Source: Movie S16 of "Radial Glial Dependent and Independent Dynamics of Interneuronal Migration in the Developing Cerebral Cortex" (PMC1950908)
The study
The authors film genetically labelled interneurons in embryonic mouse cortex, in slices and in living embryos, to study how they move within the cerebral wall and whether radial glia influence them.

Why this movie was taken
It is one of several slice recordings of interneuron movement in the cortical plate, taken without a radial glia label being shown. The tissue is a vibratome slice of embryonic day 16 cortex from Dlx5/6-cre-IRES-EGFP mice, in which only interneurons generated in the ganglionic eminence express EGFP (green). Confocal time-lapse, single panel, 6.5 h in total over 53 frames; the exact interval for this movie is not stated (8 min is given for related movies). No scale bar or clock. The compass shows pia up, ventricular surface (VS) down, ganglionic eminence (GE) left and cortex (CX) right. Coloured asterisks, added by the authors, mark individual neurons to follow.

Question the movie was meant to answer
In which direction or directions, if any, do individual interneurons move within the cortical plate?

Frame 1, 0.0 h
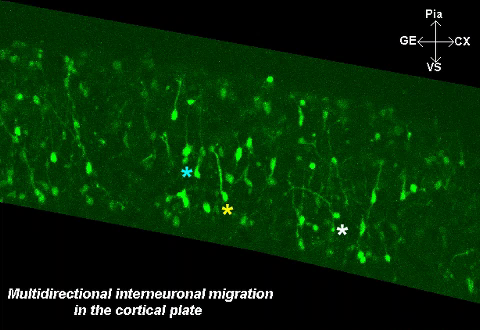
The EGFP-labelled cells are interneurons born in the ganglionic eminence, now scattered through the embryonic cortical plate among unlabelled excitatory neurons and radial glial fibres. From other work, such interneurons enter the cortex tangentially, then turn into the plate to find their layer. Each extends a leading process that samples guidance cues; the centrosome and Golgi move ahead of the soma, often into a swelling, and the nucleus follows in jumps [PMC4522564] driven by microtubule pulling and actomyosin. Branching at the leading tip lets a cell choose a new heading [PMC7642122]. The experiment asks whether cells within the plate share one heading or take several.

At the start, many interneurons already have the elongated soma and single dominant process of migrating cells, and many of these processes lie roughly radially. The yellow-marked neuron has a thick process toward the pia that bends at its tip. The cyan marker lies between two somata: a bright oval one beneath a thin pia-directed fibre, and a smaller one on its CX side with a short pia-directed process. Near the white-marked neuron, a long process arcs toward the GE side, so orientations are already mixed. Round cells without visible processes may be paused, or their processes may leave the optical plane. Polarity suggests likely headings, but one frame cannot show movement, and radial alignment alone does not prove glial contact.

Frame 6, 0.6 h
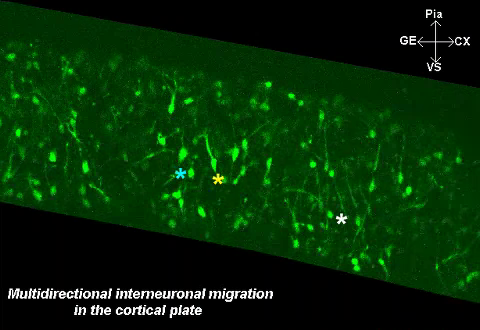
The yellow-marked interneuron is carrying its nucleus toward the pia, which confirms the heading its polarity suggested. The soma barely moves at first, then advances in uneven steps, the largest between 0.2 and 0.4 h and just before 0.6 h. It gains on the more slowly advancing tip, so the leading process shortens. This fits saltatory nucleokinesis, probably a microtubule-motor pull with actomyosin squeezing from behind; neither is labelled. Most neighbours share only a small tissue drift, so this advance is real.

The opposite heading is present too. Pia-ward of the white-marked cell, a neuron's soma holds until about 0.3 h, then slides one to two soma widths toward the VS, passing an immediate neighbour that climbs toward the pia. Just below the marginal zone, a radially elongated neuron appears to pass a stationary round one and turn obliquely toward the GE side. Beside the yellow-marked cell, a neighbour extends a process toward the VS and GE, and a bright swelling ends up near its tip, possibly a soma translocating.

The cyan- and white-marked somata make little net progress, consistent with the pause between jumps.

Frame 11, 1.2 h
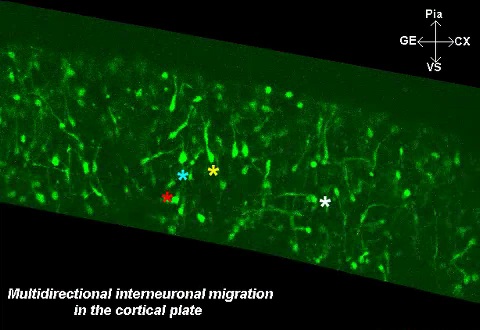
The white-marked interneuron is now migrating obliquely, toward the GE and the pia, while the yellow-marked one keeps its pial heading, so cells in the same plate follow different routes. The white-marked soma stays put until 0.8 h, covers about three soma widths by 1.0 h, then nearly stops. It travels along the process arcing toward the GE while that process's tip hardly advances. This supports the earlier reading of a pause before nucleokinesis.

The neuron pia-ward of the white-marked cell keeps descending, about two soma widths, along a radial process that extends ahead of it toward the VS, so VS-directed migration is sustained here.

The yellow-marked neuron has switched phase: its process straightens and its tip grows toward the pia faster than its soma advances, probably rebuilding the lead for another jump. GE-ward of it, an interneuron shifts its elongated body toward the pia and CX, along its oblique process. On its CX side, one of two adjacent neurons slips slightly VS-ward as the other stays.

The cyan- and newly red-marked somata barely move, but the cyan-marked one extends a thin process obliquely toward the yellow-marked cell. A long tangential process near the VS side appears so abruptly that it may partly have entered focus.

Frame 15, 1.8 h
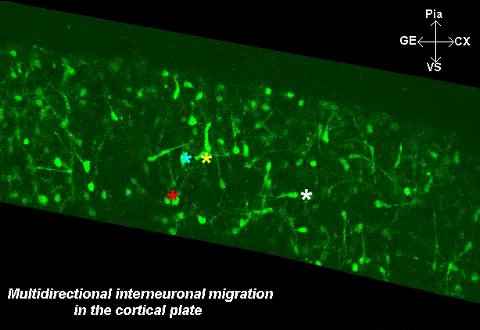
The white-marked interneuron has begun another nuclear jump: after a slow start, its soma moves about two soma widths toward the GE between 1.4 and 1.8 h. Its leading tip barely advances, so the process ahead of it shortens by roughly half, and its course is now nearly tangential. The neuron CX-ward of it travels about three soma widths toward the VS, advancing in every frame along its VS-directed process. The yellow-marked soma catches up with its tip, moving toward the pia as its process shortens, so the extension phase has given way to nuclear advance.

The cyan-marked neuron starts to move. Its process thickens where it meets the base of the yellow-marked cell, as expected of a swelling ahead of the nucleus. Its soma leaves its old place between 1.6 and 1.8 h, apparently into that thickening, and a thin tangential process emerges beyond the yellow-marked cell toward CX, probably its new lead.

The jumps are not synchronized. The oblique neuron pia-ward of the cyan-marked cell leaps toward the pia and CX before 1.4 h, then slows and rounds up, losing most of its visible process. The tangential process near the VS now carries an elongated soma GE-ward.

The paired neurons CX-ward of the yellow-marked cell hold position, so drift cannot explain these movements. The faint red-marked soma also stays put, but a thin radial process now rises from it toward the pia.

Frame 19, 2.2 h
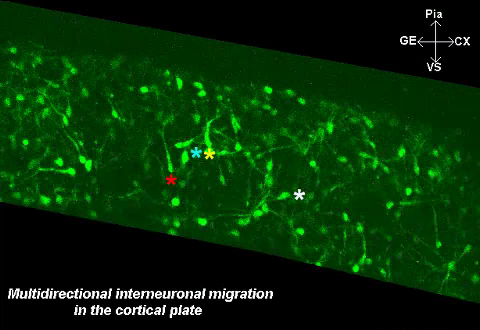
The red-marked interneuron has joined the pia-directed migrants. Its soma advances about two soma lengths along a thin radial process, mostly between 1.9 and 2.1 h, then pauses. The round cells beside its starting point stay behind.

The oblique neuron just pia- and GE-ward of the cyan marker makes the largest move, several soma widths toward the pia and CX, with steps before 1.9 h and between 2.0 and 2.1 h. Its process shortens as the soma catches up, as expected for nucleokinesis. The cyan-marked neuron is passing behind the base of the yellow-marked cell, and its tangential process beyond that cell thickens toward CX; the bright oval neighbour near its marker stays in place.

The white-marked soma travels GE-ward until about 2.0 h, then slows and becomes more compact, ending that jump. The VS-directed neuron CX-ward of it also pauses, with its process still pointing to the VS. The tangential neuron near the VS slows and rounds up too. The yellow-marked soma hardly advances while its tip bends toward the pia and CX, probably exploring a new heading, although overlapping processes obscure any branch.

Neighbours hold position, so these opposed, unsynchronized steps reflect each cell's own motility.

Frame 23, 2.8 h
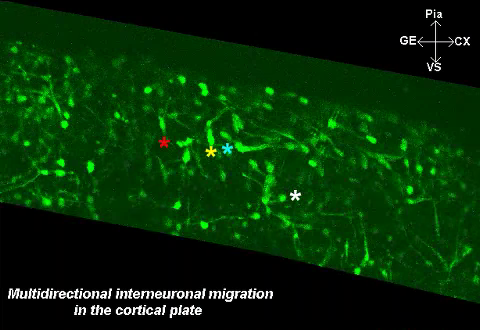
The cyan-marked interneuron is now migrating tangentially toward CX, crossing behind the still pia-directed yellow-marked cell. Its soma emerges on the yellow cell's CX side, mostly after 2.5 h, and follows a thick process already pointing that way.

A nearly perpendicular jump takes place deeper in the plate, CX-ward of the white-marked cell. The neuron that has been descending holds until 2.5 h, then its soma drops about three soma widths along its VS-directed process, a second clear nucleokinesis toward the VS.

The red-marked soma climbs toward the pia in steps, pausing around 2.5-2.6 h and then advancing again, while its leading process shortens. Farther toward the GE, one of two adjacent neurons leaves its stationary partner and moves obliquely toward the pia and GE. This again argues against drift.

The yellow-marked soma barely advances, but its bent process extends toward the pia and CX. A swelling at the bend may hold the centrosome and Golgi before the next jump, though neither is labelled. The white-marked soma stays in place and rounds up further, still paused.

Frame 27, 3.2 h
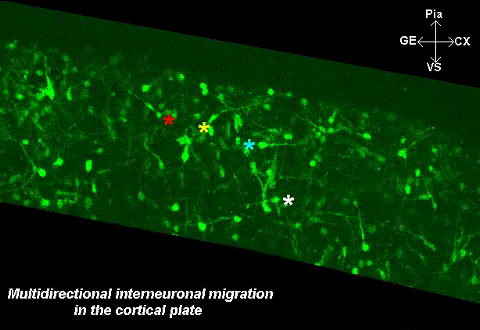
The interneurons are turning as well as stepping. The yellow-marked neuron carries its cell body around the bend in its leading process. The swelling beyond the bend enlarges by 3.0 h, the trailing part thins and moves up by 3.2 h, and the tip lengthens toward the pia and CX. This supports the earlier reading that the bend was a new heading.

The cyan-marked neuron shows a likely nucleokinesis cycle: a swelling lies ahead of the nearly still soma at 2.9-3.0 h, then the soma moves CX-ward into its place by 3.2 h. The swelling could instead be an overlapping neighbour.

The red-marked neuron's process now points toward the pia and GE, and its soma tilts that way. Far on the GE side, one neuron makes a large jump in the same direction. Another, nearer the VS, moves GE-ward to a branch point, and its pia-directed process persists as its old VS-directed one fades, probably branch selection.

The white-marked soma creeps GE-ward again.

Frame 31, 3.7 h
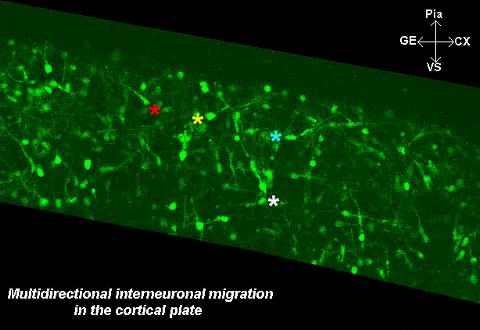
The cyan-marked interneuron makes another long tangential advance. Its soma stays put until 3.4 h, then elongates and moves CX-ward in each frame, three to four soma widths in all. Its leading process now curves slightly pia-ward and guides the soma's path, so nuclear transport is probably sustained here rather than one brief jump.

The yellow-marked neuron completes its turn: the soma gathers beyond the bend by 3.6 h and its rear retracts, consistent with actomyosin contraction behind the nucleus. The fork ahead of it may be a branched leading process or a crossing neighbour.

The white-marked soma jumps GE-ward before 3.4 h, then pauses. A neighbour crosses its path toward the pia, approaching the fork in its own process. The red-marked neuron continues toward the pia and GE. On the far GE side, another leaves its cluster straight toward the pia, while a neuron near the VS elongates, then shifts GE-ward toward its stationary partner. Shared drift cannot produce these crossing routes.

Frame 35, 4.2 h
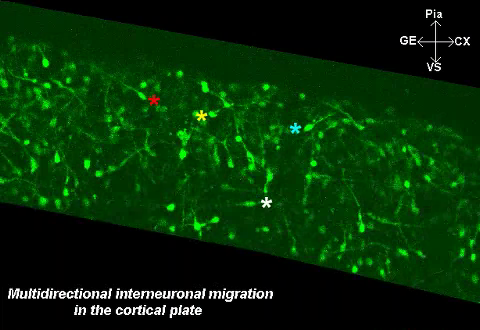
The cyan-marked interneuron is now steering from its tangential course obliquely toward the pia and CX, again in discrete steps. It rounds up and nearly pauses until 3.9 h, then its soma elongates into the thick part of its leading process and advances until 4.1 h before slowing. As it separates from an arching process farther toward CX, that process looks like a neighbour's, while its own lead still rises toward the pia.

The white-marked neuron holds until 4.0 h, then stretches and jumps GE-ward. Beside it, one bright neuron climbs toward the pia and GE along its process while its partner stays put, consistent with cell-specific nucleokinesis.

Deeper and toward CX, a tangential neuron passes CX-ward across a radial neuron that is advancing pia-ward, so local position does not dictate heading. GE-ward of these, the neuron that descended earlier still rests near the VS, but by 4.2 h a thin process points from it back toward the pia, perhaps a change of polarity.

The red-marked soma creeps pia- and GE-ward. The yellow-marked one barely moves; brightening at the fork ahead could be a pre-jump swelling or an overlapping neighbour.

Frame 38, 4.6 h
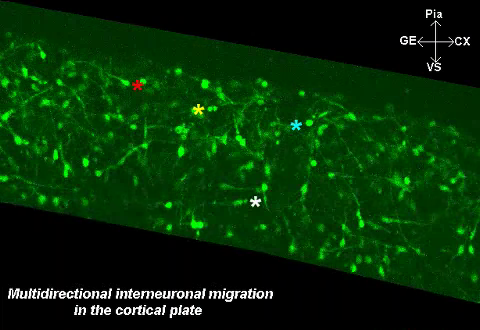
The red-marked interneuron makes a fresh nuclear jump toward the pia and GE. Its soma barely moves until 4.4 h, then accelerates along its oblique process, passing a round neighbour that stays put. The white-marked soma also steps GE-ward, mostly after 4.5 h, and stretches as it does.

VS-directed migration recurs in new cells. Just pia-ward of the white-marked cell, a neuron's bright body appears farther VS-ward along its radial process by 4.4 h, then holds while a thin process extends farther VS-ward; an overlapping cell could exaggerate this step. On its CX side, another radial neuron thickens into its VS-directed process and its soma gathers one to two soma widths VS-ward by 4.6 h. Toward the yellow-marked cell, two neurons climb pia- and GE-ward, one reaching a fork, the other its stationary partner.

The cyan-marked soma rounds up and pauses. The neuron beyond it moves pia- and GE-ward along the arching process, confirming that process as its own. The yellow-marked soma stays put; its link to the fork fades into small swellings, perhaps a retracting branch or loss of focus.

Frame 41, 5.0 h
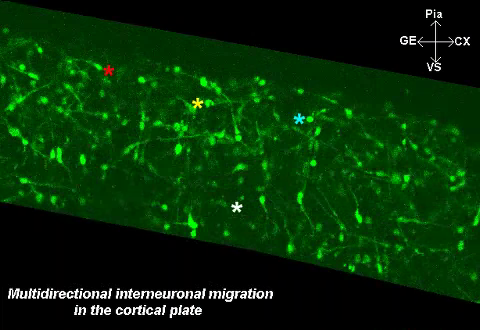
The red-marked interneuron sustains its migration toward the pia and GE. Its soma advances in every frame, several soma widths in all, while the round neighbour near its starting point stays put, so nuclear transport is probably being renewed without the usual long pause.

Two VS-directed neurons continue. The bright one beside the white-marked cell holds until 4.8 h, then jumps VS-ward along its thin process and pauses, making overlap a weaker explanation for its earlier step. Its CX-side neighbour creeps VS-ward in small steps while its leading process lengthens ahead of it, and another radial neuron farther toward CX edges pia-ward. Between these, the neuron that descended earlier creeps pia-ward beneath a thickening in its pia-directed process, as if preparing to reverse.

GE-ward of the yellow-marked cell, a soma at the elbow of an oblique process climbs pia-ward along a radial one, so that elbow may be a branch point or two overlapping cells. Near the VS, a cell in a pair tapers toward the pia, perhaps polarizing.

The white-marked soma creeps GE-ward and fades, probably leaving the optical plane. The yellow- and cyan-marked somata make little progress.

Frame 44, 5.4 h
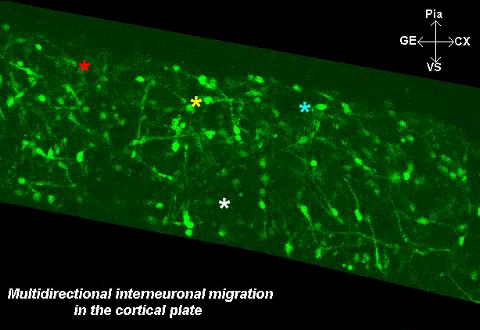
The cyan-marked interneuron makes another nuclear jump, obliquely toward the pia and CX: its round soma elongates by 5.1 h, advances through 5.2 h, then slows. Just VS-ward of its starting point, another neuron extends an oblique process toward the VS and GE, and its soma appears to follow by 5.4 h, nearly the opposite heading.

Deeper and toward CX, a single cell reverses. The neuron that earlier descended to the VS side moves its soma into the thickening ahead of it by 5.2 h, then jumps pia- and GE-ward along the oblique process beyond. In culture, too, migrating interneurons can reverse polarity [PMC4522564]. Its GE-side neighbour moves VS-ward in every frame along the process ahead of it, while a third radial neuron stays put. Radial alignment therefore does not fix polarity; each cell probably positions its own centrosome and actomyosin contraction.

The red-marked neuron's course flattens into a nearly tangential GE-ward path beneath the marginal zone, then it dims, probably leaving focus. The white-marked soma is too faint to follow confidently. The yellow-marked soma barely moves; its apparent link to the fork is continuous again, favouring focus loss over branch retraction.

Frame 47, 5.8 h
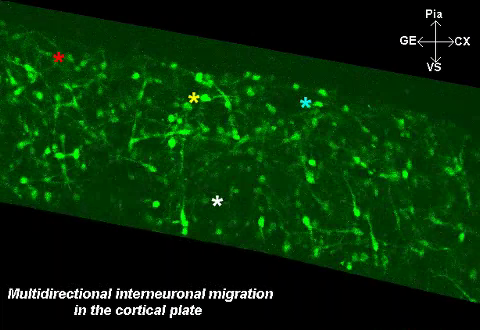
Migration in opposite directions continues side by side. Two interneurons jump pia-ward. One, beside the yellow-marked cell, barely moves until 5.6 h, then leaves its stationary partner and reaches the fork. The fork therefore probably includes this neighbour's leading process, not just a branch of the yellow-marked cell. The other, toward CX, advances in every frame toward the pia and GE along its oblique process, then makes its largest step by 5.8 h, stopping beside a round cell that never moves.

Two neurons move VS-ward. One accelerates over the interval as its leading process shortens, as expected when the nucleus closes on the tip. Its CX-side neighbour jumps mostly by 5.6 h, then slows. Deeper still, another soma climbs pia-ward along a radial process. Such opposed steps probably reflect each cell's own polarity and force generation.

The yellow- and cyan-marked somata mostly share the tissue drift, so both remain paused. The red- and white-marked somata are too faint to follow confidently.

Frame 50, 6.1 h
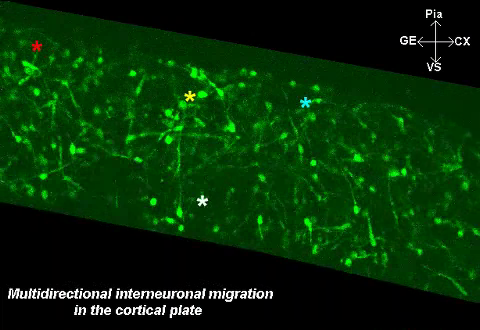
Interneurons keep choosing separate routes, and two now jump away from stationary neighbours. Just VS-ward of the cyan-marked cell, a radial neuron climbs past a round cell that holds position. It makes its largest step by 5.9 h, slows, then advances again with its soma stretched along a pia-directed process, as expected for repeated nucleokinesis. Near the VS side, a short GE-directed process first projects from a radial pair, then by 6.0 h a soma lies GE-ward of it, probably one that followed that process.

An oblique neuron farther toward the GE also migrates toward the GE and pia, in smaller, steadier steps.

At the fork, the soma continues toward the pia and GE along one arm, while the apparent link to the paused yellow-marked cell fades. This strengthens the view that the fork belongs mainly to a neighbour.

Both VS-directed neurons now pause, moving only with tissue drift, as does the cyan-marked soma. The red- and white-marked somata remain too faint to confirm.

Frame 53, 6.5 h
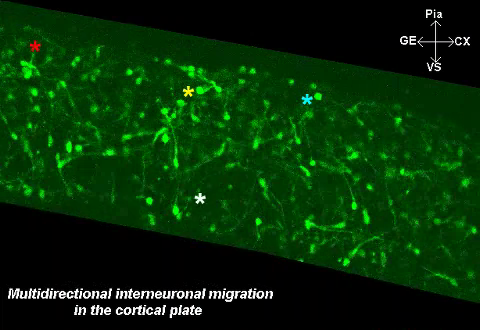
Interneurons keep jumping along opposed routes to the end of the recording. Between the yellow- and red-marked cells, a tangential neuron barely moves until 6.2 h, then its soma elongates and jumps GE-ward along its leading process before slowing, a clear nucleokinesis cycle. Deep toward CX, a radial neuron climbs pia-ward, fastest at first, while its neighbour only drifts. GE-ward of these, another neuron shifts modestly VS-ward by 6.2 h, then holds with its VS-directed process extended.

Near the VS, a stationary soma gains a long oblique process toward the pia and CX by 6.5 h, probably growth toward a new heading, though refocusing could contribute.

The yellow-marked soma stays paused, but its link to the fork returns and thickens, so my last note leaned too heavily on its fading. The cyan-marked soma looks rounder and makes little progress.

Across 6.5 h, cells moved pia-ward, VS-ward, tangentially and obliquely, with no shared heading. Without a glial label, the movie cannot show what guides each choice.

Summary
EGFP-labelled interneurons move through the cortical plate in a repeated cycle: the leading process sets a heading, the soma jumps along it, then the cell pauses. From other work, microtubule pulling and actomyosin drive the nuclear jump [PMC7642122]; neither is labelled here. Cells kept separate timetables and routes. Tissue drift was small at first but carried most stationary cells about a soma width or more toward the GE and pia in the last 1.6 h, so small late shifts in those directions count for little; the jumps described exceed or oppose it.

- The yellow-marked cell climbed toward the pia in steps (0–1.8 h), followed its bent process toward the pia and CX (2.8–3.7 h), then mostly paused.
- The white-marked cell went obliquely toward the GE and pia (0.8–1.0 h), then stepped nearly tangentially GE-ward until it faded around 5 h.
- The red-marked cell climbed pia-ward (1.9–2.8 h), veered obliquely toward the pia and GE, and was nearly tangential by 5.4 h, when it dimmed.
- The cyan-marked cell left its place by 1.8 h, crossed behind the yellow-marked cell and travelled CX-ward (2.5–3.7 h), then steered toward the pia and CX, pausing after about 5.2 h.
- One unmarked cell descended about ten soma widths toward the VS (0.3–2.9 h), rested, then reversed and climbed pia-ward after about 5 h. Two others moved VS-ward between 4.3 and 5.8 h.

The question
Interneurons in the cortical plate move in many directions: toward the pia, toward the VS, tangentially toward the GE or CX, and obliquely between these. Single cells also change heading, and one reverses.

The movie answers this clearly in kind. Comparing 0.0, 2.2, 3.7 and 5.4 h shows the yellow-marked cell going pia-ward, the white-marked one GE-ward, the cyan-marked one CX-ward and the red-marked one turning from radial to GE-ward. The VS-directed steps come from unmarked neurons, most clearly between 0.3 and 2.9 h and between 4.8 and 5.8 h. Late red and white positions rest largely on the authors' markers.

It does not give the proportion taking each route, since cells leave focus and overlap, nor show whether radial glia guide them.

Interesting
1. The yellow- and cyan-marked cells both slow and round up in the upper plate (after about 4 and 5.2 h). They may be settling, or waiting before entering the marginal zone. Low confidence: two cells, and pauses occur elsewhere. Longer imaging, with later staining for maturation markers, could separate these.

2. Interneurons may change heading in several ways. The yellow-marked cell appears to move its soma around a bend in its existing process (2.8–3.7 h), a neuron near the VS seems to choose between branches (3.2 h), and the descending neuron seems to grow a new process from its opposite pole before reversing (4.2–5.4 h). Moderate confidence for the bend and the reversal, lower for branching because processes overlap. Sparse membrane labelling with a centrosome marker, imaged in 3D, would test it.

3. Some round cells stay put while neighbours jump past or leave them. One, CX-ward of the yellow-marked cell, does not even share the late tissue drift, so it may be dead or stuck at the slice surface rather than a paused migrant; the others could be in long pauses, settled or unhealthy. I am fairly sure of the immobility, unsure of the cause. Viability dyes, calcium imaging and birthdating would distinguish these.

